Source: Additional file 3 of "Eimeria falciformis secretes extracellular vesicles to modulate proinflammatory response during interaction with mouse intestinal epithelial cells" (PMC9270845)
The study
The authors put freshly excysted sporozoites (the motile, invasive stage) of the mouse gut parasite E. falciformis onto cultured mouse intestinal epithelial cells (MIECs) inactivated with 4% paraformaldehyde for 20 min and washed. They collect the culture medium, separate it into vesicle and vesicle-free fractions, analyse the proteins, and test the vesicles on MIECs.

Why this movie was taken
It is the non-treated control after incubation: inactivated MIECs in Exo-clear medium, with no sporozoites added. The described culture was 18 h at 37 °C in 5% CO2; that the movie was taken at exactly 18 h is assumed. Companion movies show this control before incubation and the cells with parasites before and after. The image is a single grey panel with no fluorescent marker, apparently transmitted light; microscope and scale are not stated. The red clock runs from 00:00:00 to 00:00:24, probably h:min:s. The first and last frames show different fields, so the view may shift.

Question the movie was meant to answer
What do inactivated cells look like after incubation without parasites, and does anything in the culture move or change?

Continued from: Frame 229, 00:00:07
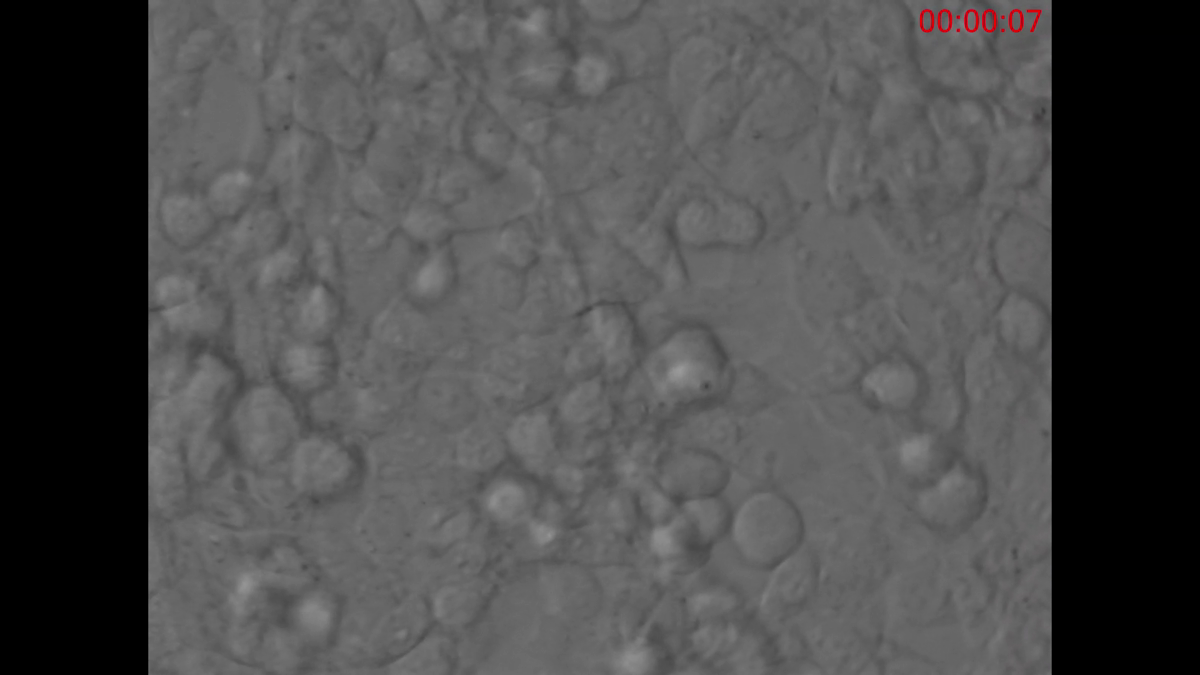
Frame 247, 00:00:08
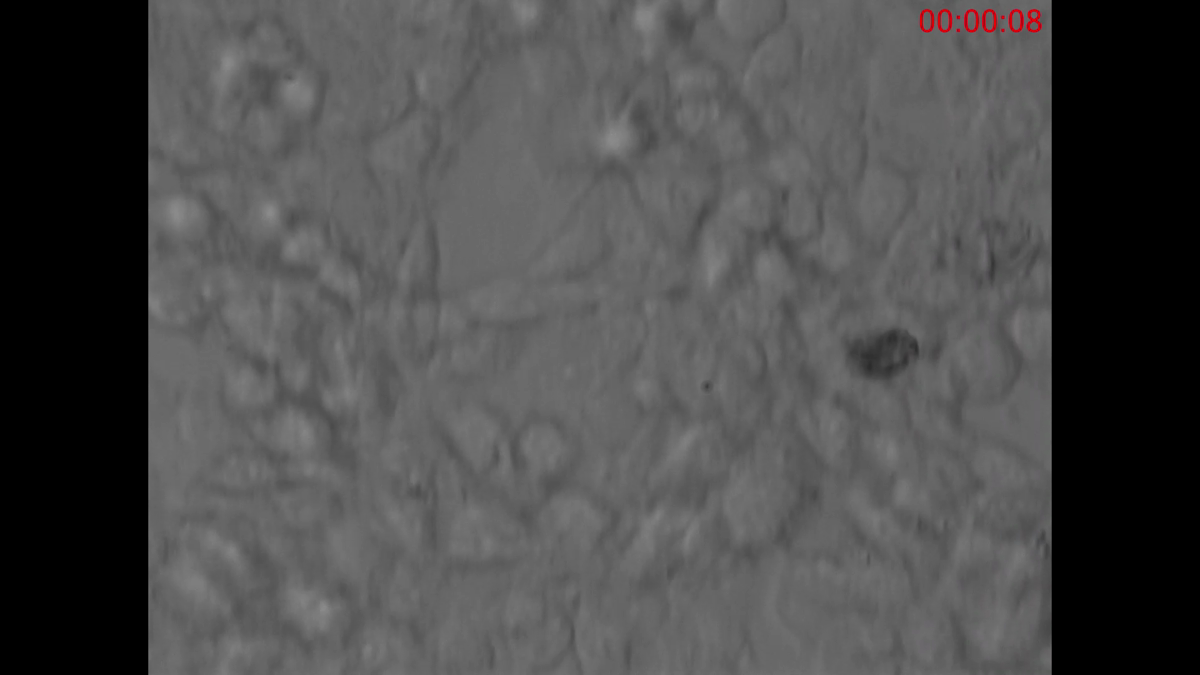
The fixed cells remain passive through a much longer slide, which starts after a brief pause, runs roughly at right angles to the earlier path, and replaces most of the earlier cells. The clump around a dark patch crosses the field without separating, so its cells are probably crosslinked to each other and to the layer, and anchorage now holds in a second direction.

The slide uncovers a dark, granular body about the size of a rounded cell. It keeps nearly constant spacing from a bright rounded cell, so it seems to rest on or stick to the layer. It could be a condensed dead cell, whose dense contents scatter light, or a precipitate or foreign particle; its darkness alone cannot decide. It is too broad and irregular for a slender sporozoite.

Stretched cells border a smooth, pale area that is either a bare gap or one very thin, spread cell. A gap could reflect growth that had not closed before fixation, or cells lost in washing; no cell detaches here.

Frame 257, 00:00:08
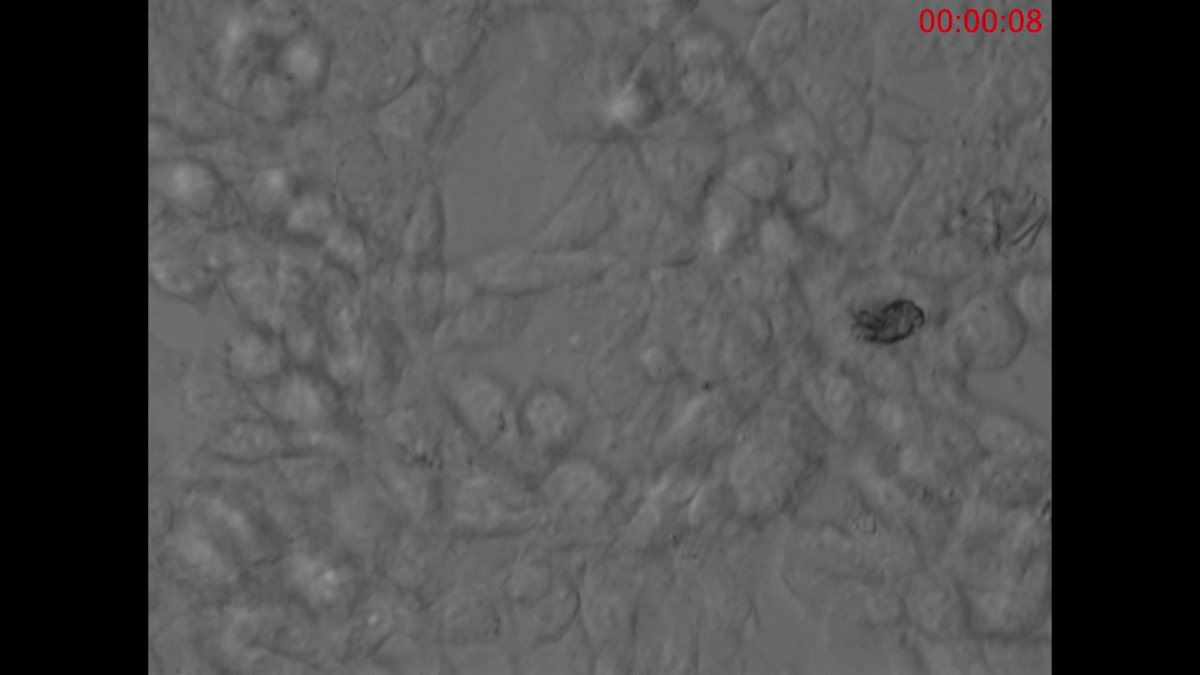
The fixed cells stay passive as the slide slows to small steps, and the layer keeps its spacing throughout. With blur gone, the stretched cells beside the pale area show taut, gently concave margins. In living epithelial cells, actomyosin pulling between adhesion sites draws free edges into such curves; here crosslinking probably preserved the shape after the pulling stopped. The area itself is not empty: it holds a faint, smooth disc about the size of a flat cell's nucleus. That could be the nucleus of one very thin, spread cell, which I now favour slightly, or a pale membrane sphere lying in a bare gap. Either way, no cell spreads into it, as dead cells could not.

The dark body resolves into folded, sharply edged strands with a frayed end, so I now think a precipitate, fibre or other debris more likely than the condensed dead cell I suggested. Straight, dark, slender strokes lie nearby. They cross at angles and keep their spacing from the cells, with no gliding or flexing, so they are probably crystals or debris. With no sporozoites added, they warn that slenderness alone cannot identify a parasite in the companion movies.

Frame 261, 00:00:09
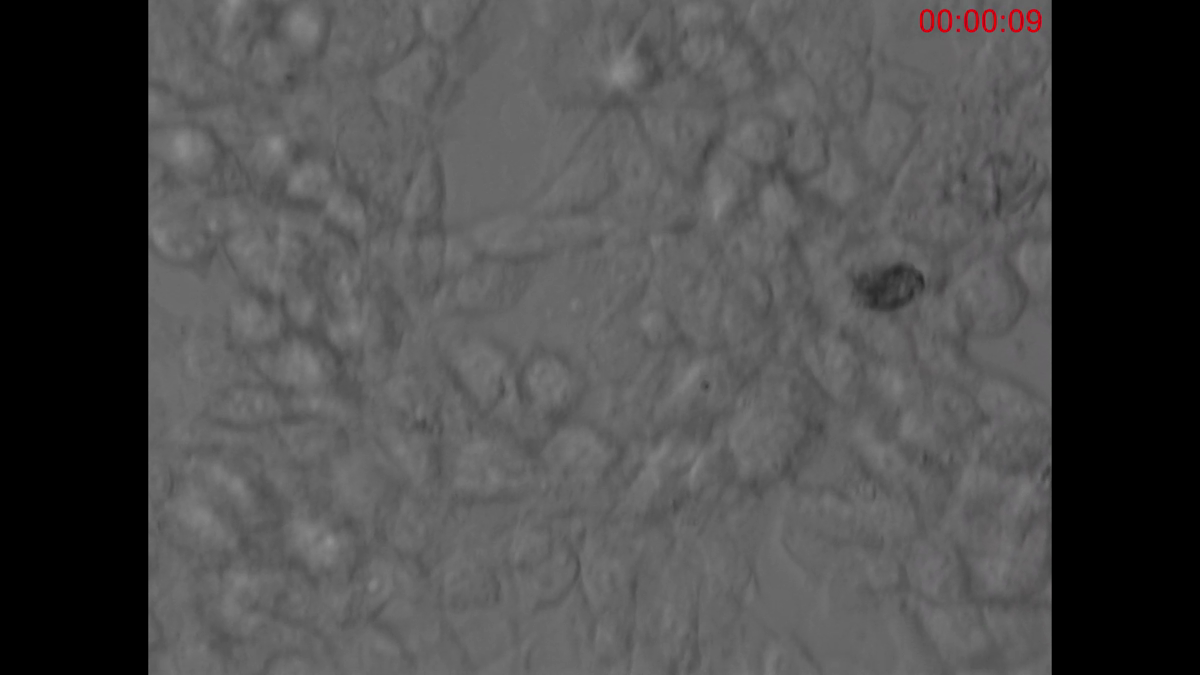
The fixed cells still do nothing of their own. The whole layer slides at a nearly steady pace, and the stretched cells keep their taut, concave margins around the pale area. Crosslinked cortex and adhesions would hold those edges without active tension, and the area neither widens nor fills in, whether it is a gap or one very thin cell.

The dark body keeps its spacing from the broad rounded cell beside it, so it is probably stuck to the layer, or at least resting on it. Its folded strands merge into a darker mass, which could be mistaken for a condensing cell. However, the nearby slanted strokes soften while one lying along the direction of travel stays clearer, so motion blur explains the change better. The debris reading stands, with no sign of gliding or flexing. The small round speck near the middle of the layer stays put as cells pass it, again fitting dirt in the optics.

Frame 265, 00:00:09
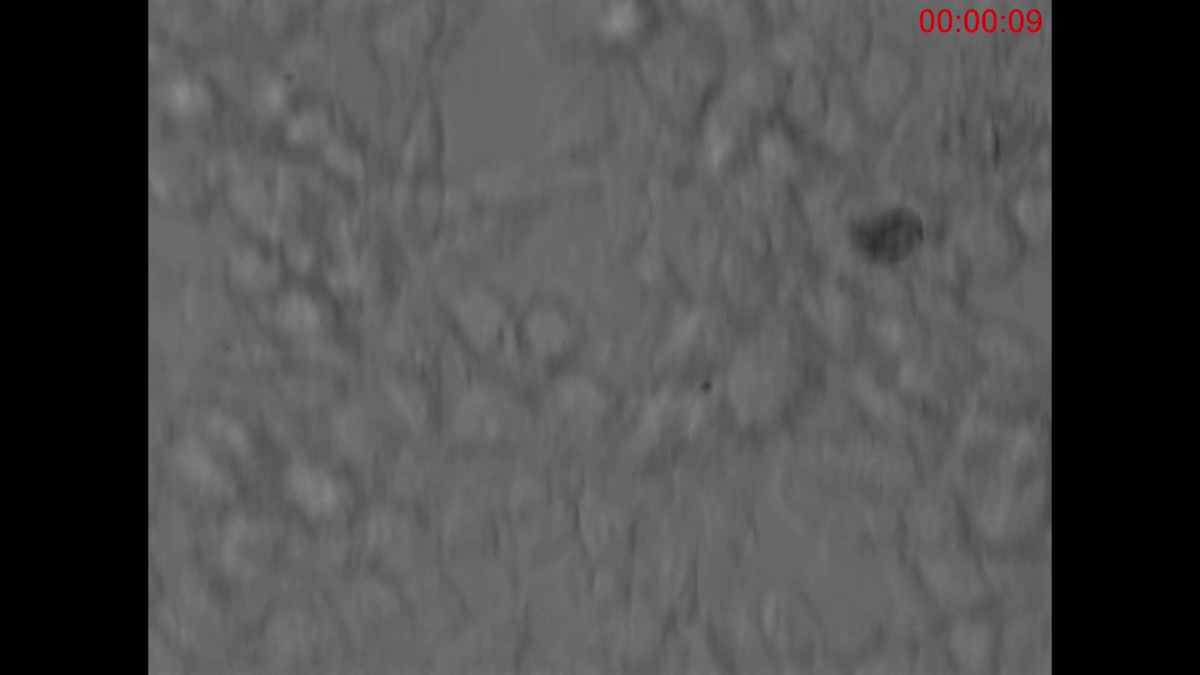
The fixed cells remain passive while the layer's slide speeds up from a small step to a larger one. The stretched cells around the pale area, the dark body and its broad rounded neighbour all travel together, so the faster start frees nothing visible from the crosslinked layer.

Cell margins lying across the direction of travel almost vanish, including the long cell bordering the pale area, while margins along it persist. Lysis or loss of contacts would not select borders by orientation, so this is motion blur.

Two similar rounded cells near the pale area keep their spacing. They could be sisters fixed soon after division or just neighbours; their internal detail, clear before the slide quickened, is now too blurred to help. A second dark speck, near the bright rounded cells, also stays put as they pass, so it too is probably dirt in the optics rather than a vesicle.

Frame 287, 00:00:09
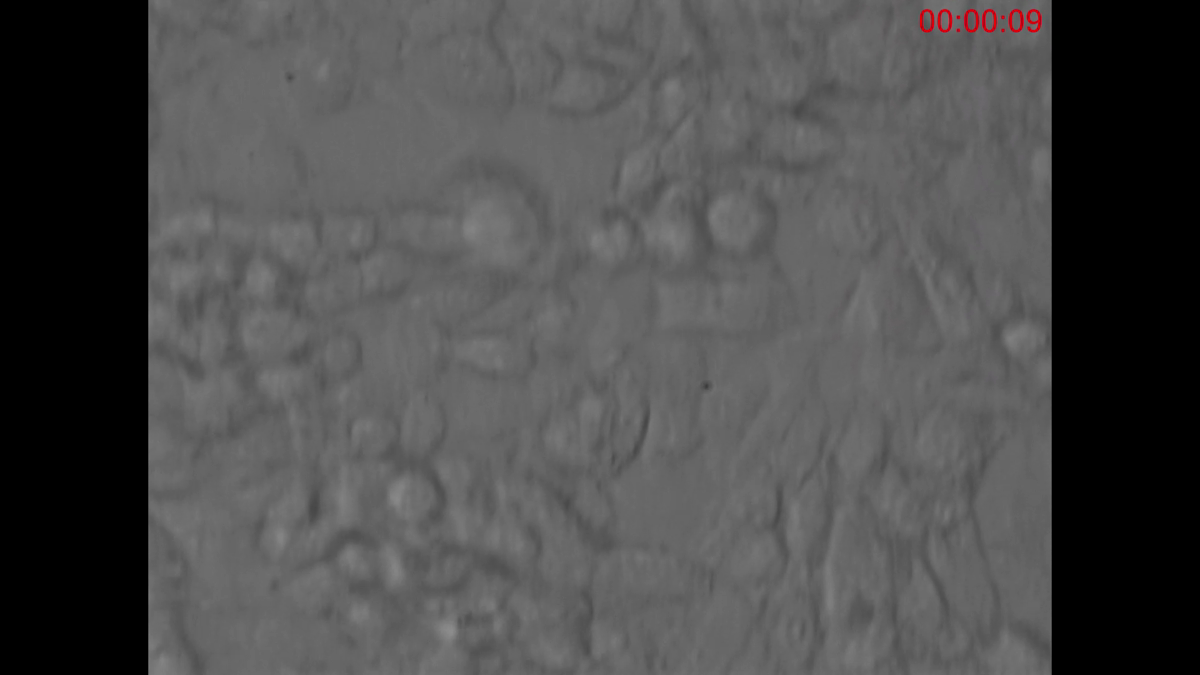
The fixed cells still do nothing of their own while the slide speeds up, then slows, carrying the dark body out of view and exposing a new region. One large rounded cell and three smaller ones cross it in a row with unchanged spacing, again fitting a crosslinked, anchored layer. The large one stays soft-edged after its neighbours sharpen, so it probably stands taller or perches on other cells, yet it does not lag or roll.

Cell shape varies strongly here. Compact cells crowd into clumps, while others are triangular or drawn out, with straight margins and pointed ends. In living cultures, tension between a few adhesion sites produces such points; crosslinking probably preserved them. The mix could reflect local crowding or a second, fibroblast-like cell type, which shape alone cannot settle. Another smooth, pale area lies beside the row. It could be very thin, spread cells or a patch left bare before fixation, though earlier cell loss during washing or incubation remains possible.

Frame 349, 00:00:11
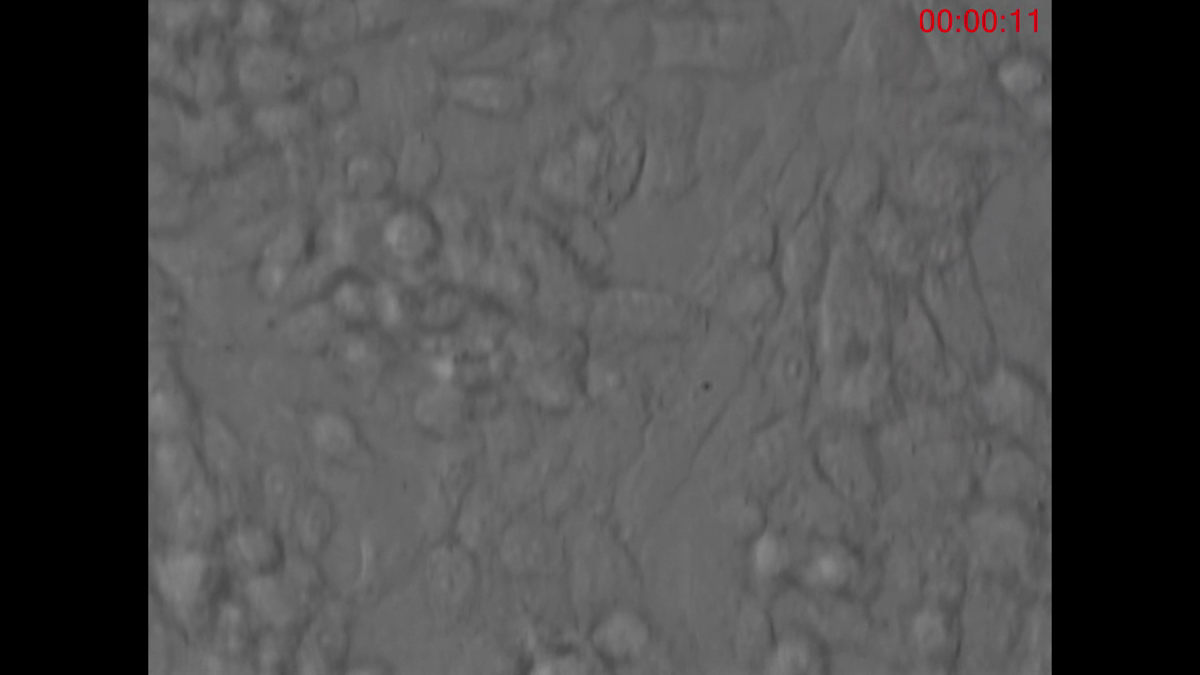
The fixed cells hold still through a pause of about a second and a half, giving the clearest view so far of their interiors. A row of granules in one elongated cell, small spots inside a bright rounded cell and beads around a smaller round cell keep their arrangement apart from slight back-and-forth shifts of the whole view. In living cytoplasm such granules would usually jitter or be hauled along microtubules; their stability fits a crosslinked gel without motor activity, though so short a pause cannot exclude slow drift. The large rounded cell stays soft while flat cells sharpen, supporting its greater height.

The layer then slides on in the same direction as before the pause, and cells and clumps keep their spacing, so stopping and restarting dislodges nothing visible. A fine strand reaching the lower clump fades as this begins, probably from motion blur rather than breakage. The newly exposed cells repeat the mix of clumps, drawn-out cells and smooth pale areas, so patchiness is widespread without parasites.

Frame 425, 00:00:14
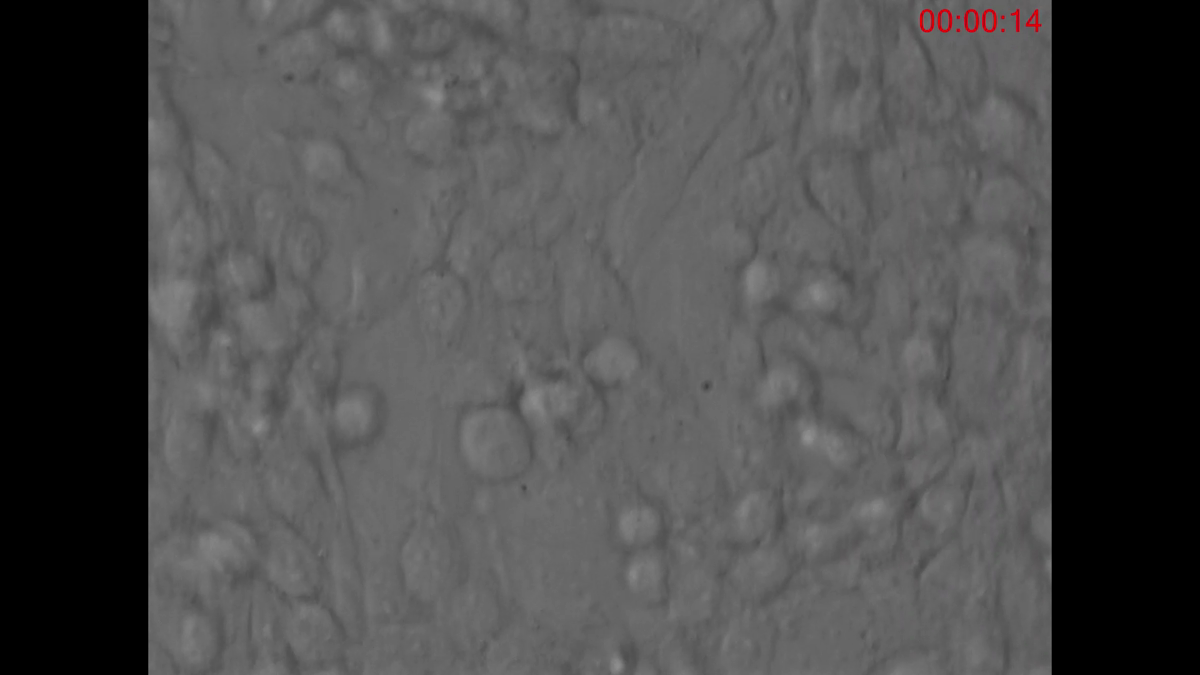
The fixed cells hold still through another pause of about a second and a half, in which the view only creeps. Spots inside the bright rounded cell and a row of dark grains in the clump below it keep their order while the whole view shifts slightly. Live granules would probably have jittered or been hauled visibly in that time, so this strengthens the case for a crosslinked cytoplasm without motor activity. The long, fine strand reaching the clump reappears as the view sharpens, confirming that it had blurred, not broken. It could be a retraction fibre or thin protrusion stiffened by crosslinked actin.

The layer then slides on, with clumps keeping their spacing. It exposes a large, smooth sphere pressed against a ragged clump, probably a bleb or swollen cell, and two touching rounded cells of similar size, perhaps sisters fixed after division. With no parasites added, these rounded and swollen forms are part of the culture's own background.

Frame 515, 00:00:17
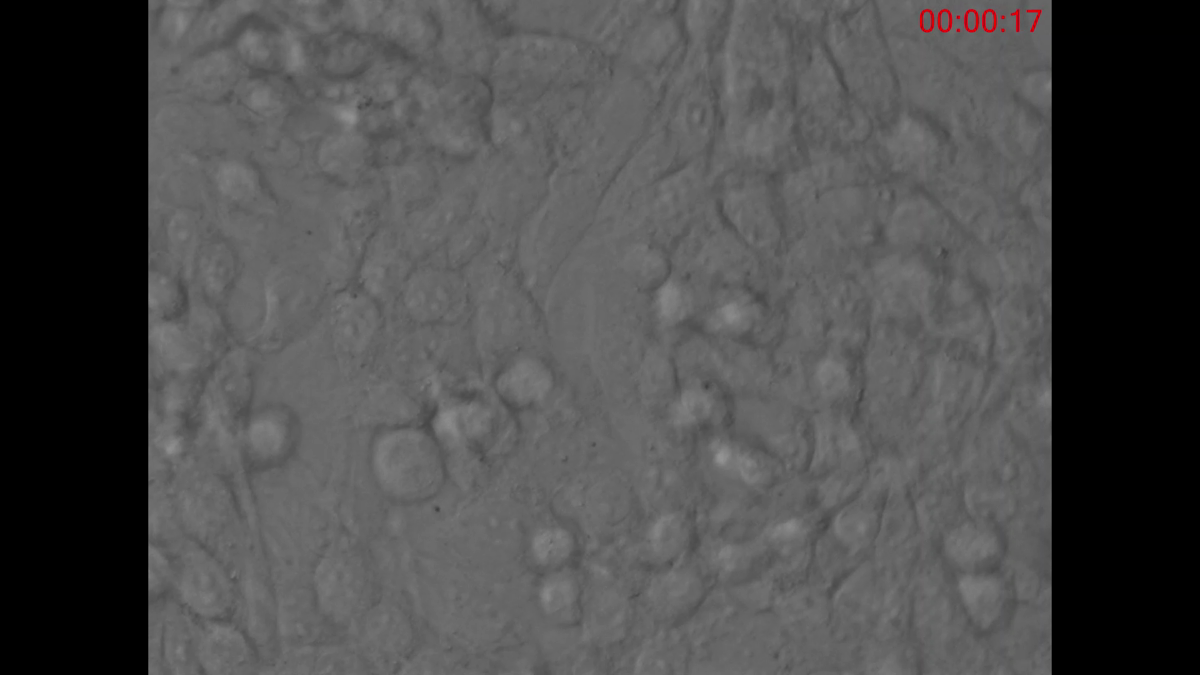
The fixed cells still produce no movement of their own. After a short pause, the layer slides sideways, then reverses and travels more than halfway back. The smooth sphere, ragged clump and sister-like pair come back with the same contacts, and a rounded cell that had almost left the view returns beside its long strand. A loosely held cell would probably have ended displaced, so this favours lasting attachment through crosslinked surface proteins, although the medium may have moved with them.

The large sphere shows a paler interior within a thin rim, so I now lean slightly toward a swollen, rounded cell over an empty bleb. Newly exposed is another touching pair, one member tapering to a blunt point, possibly sisters or merely neighbours.

The stationary dark speck briefly overlies a rounded cell, mimicking an internal body, before the cell moves away. In the parasite-treated movies, such an overlap could be mistaken for an inclusion or invasion.

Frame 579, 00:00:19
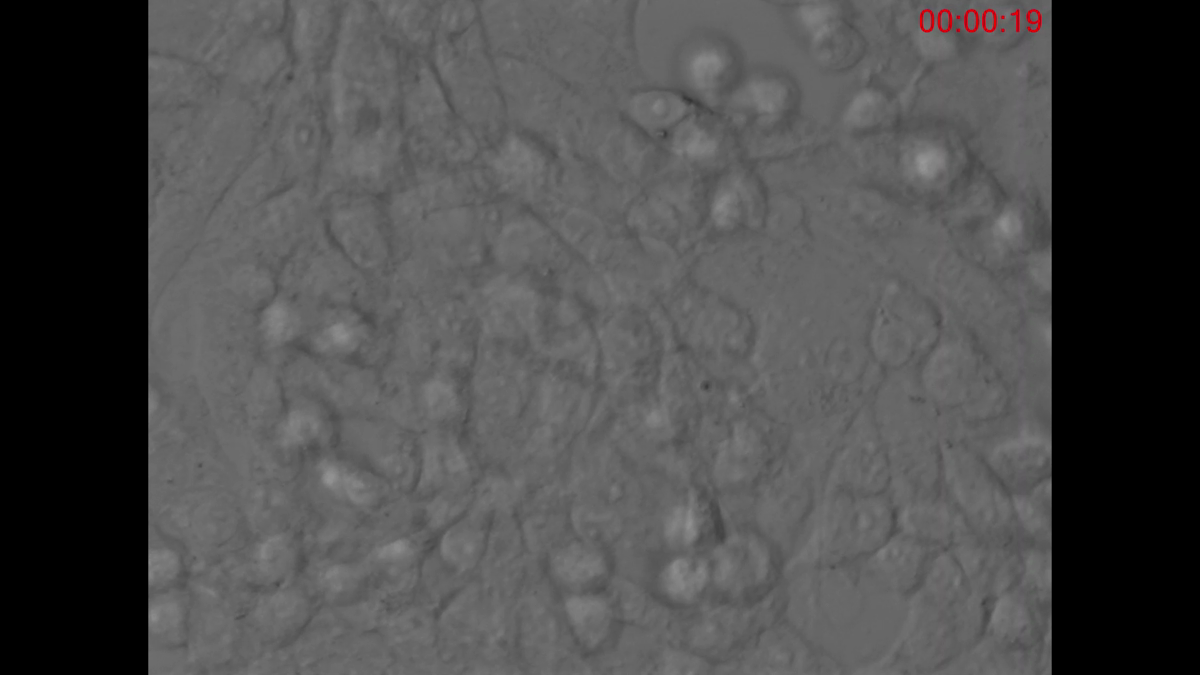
The fixed cells again make no movement of their own. The layer slides sideways, races fast enough to blur every border, then reverses and creeps partway back. The tapered pair keeps its contact and blunt tip through this, and newly exposed cells return with the same spacing, so the sharper turn still dislodges nothing visible.

The new region shows rounded cells strung along the curved edge of a smooth, pale area, either a gap in the layer or very thin, spread cells. Cells at a free edge have fewer neighbours to hold them, and in living cultures contractile edges can retract and heap up. Such retraction before fixation could explain the row, although crowding or dying cells remain possible. A fine strand still spans between rounded cells here, perhaps a retraction fibre stiffened by crosslinking.

Near this edge, flat cells keep clear borders, and a lemon-shaped cell among the rounded ones shows an intact-looking nucleus with a central spot. Incubation has therefore not visibly dissolved cells even here.

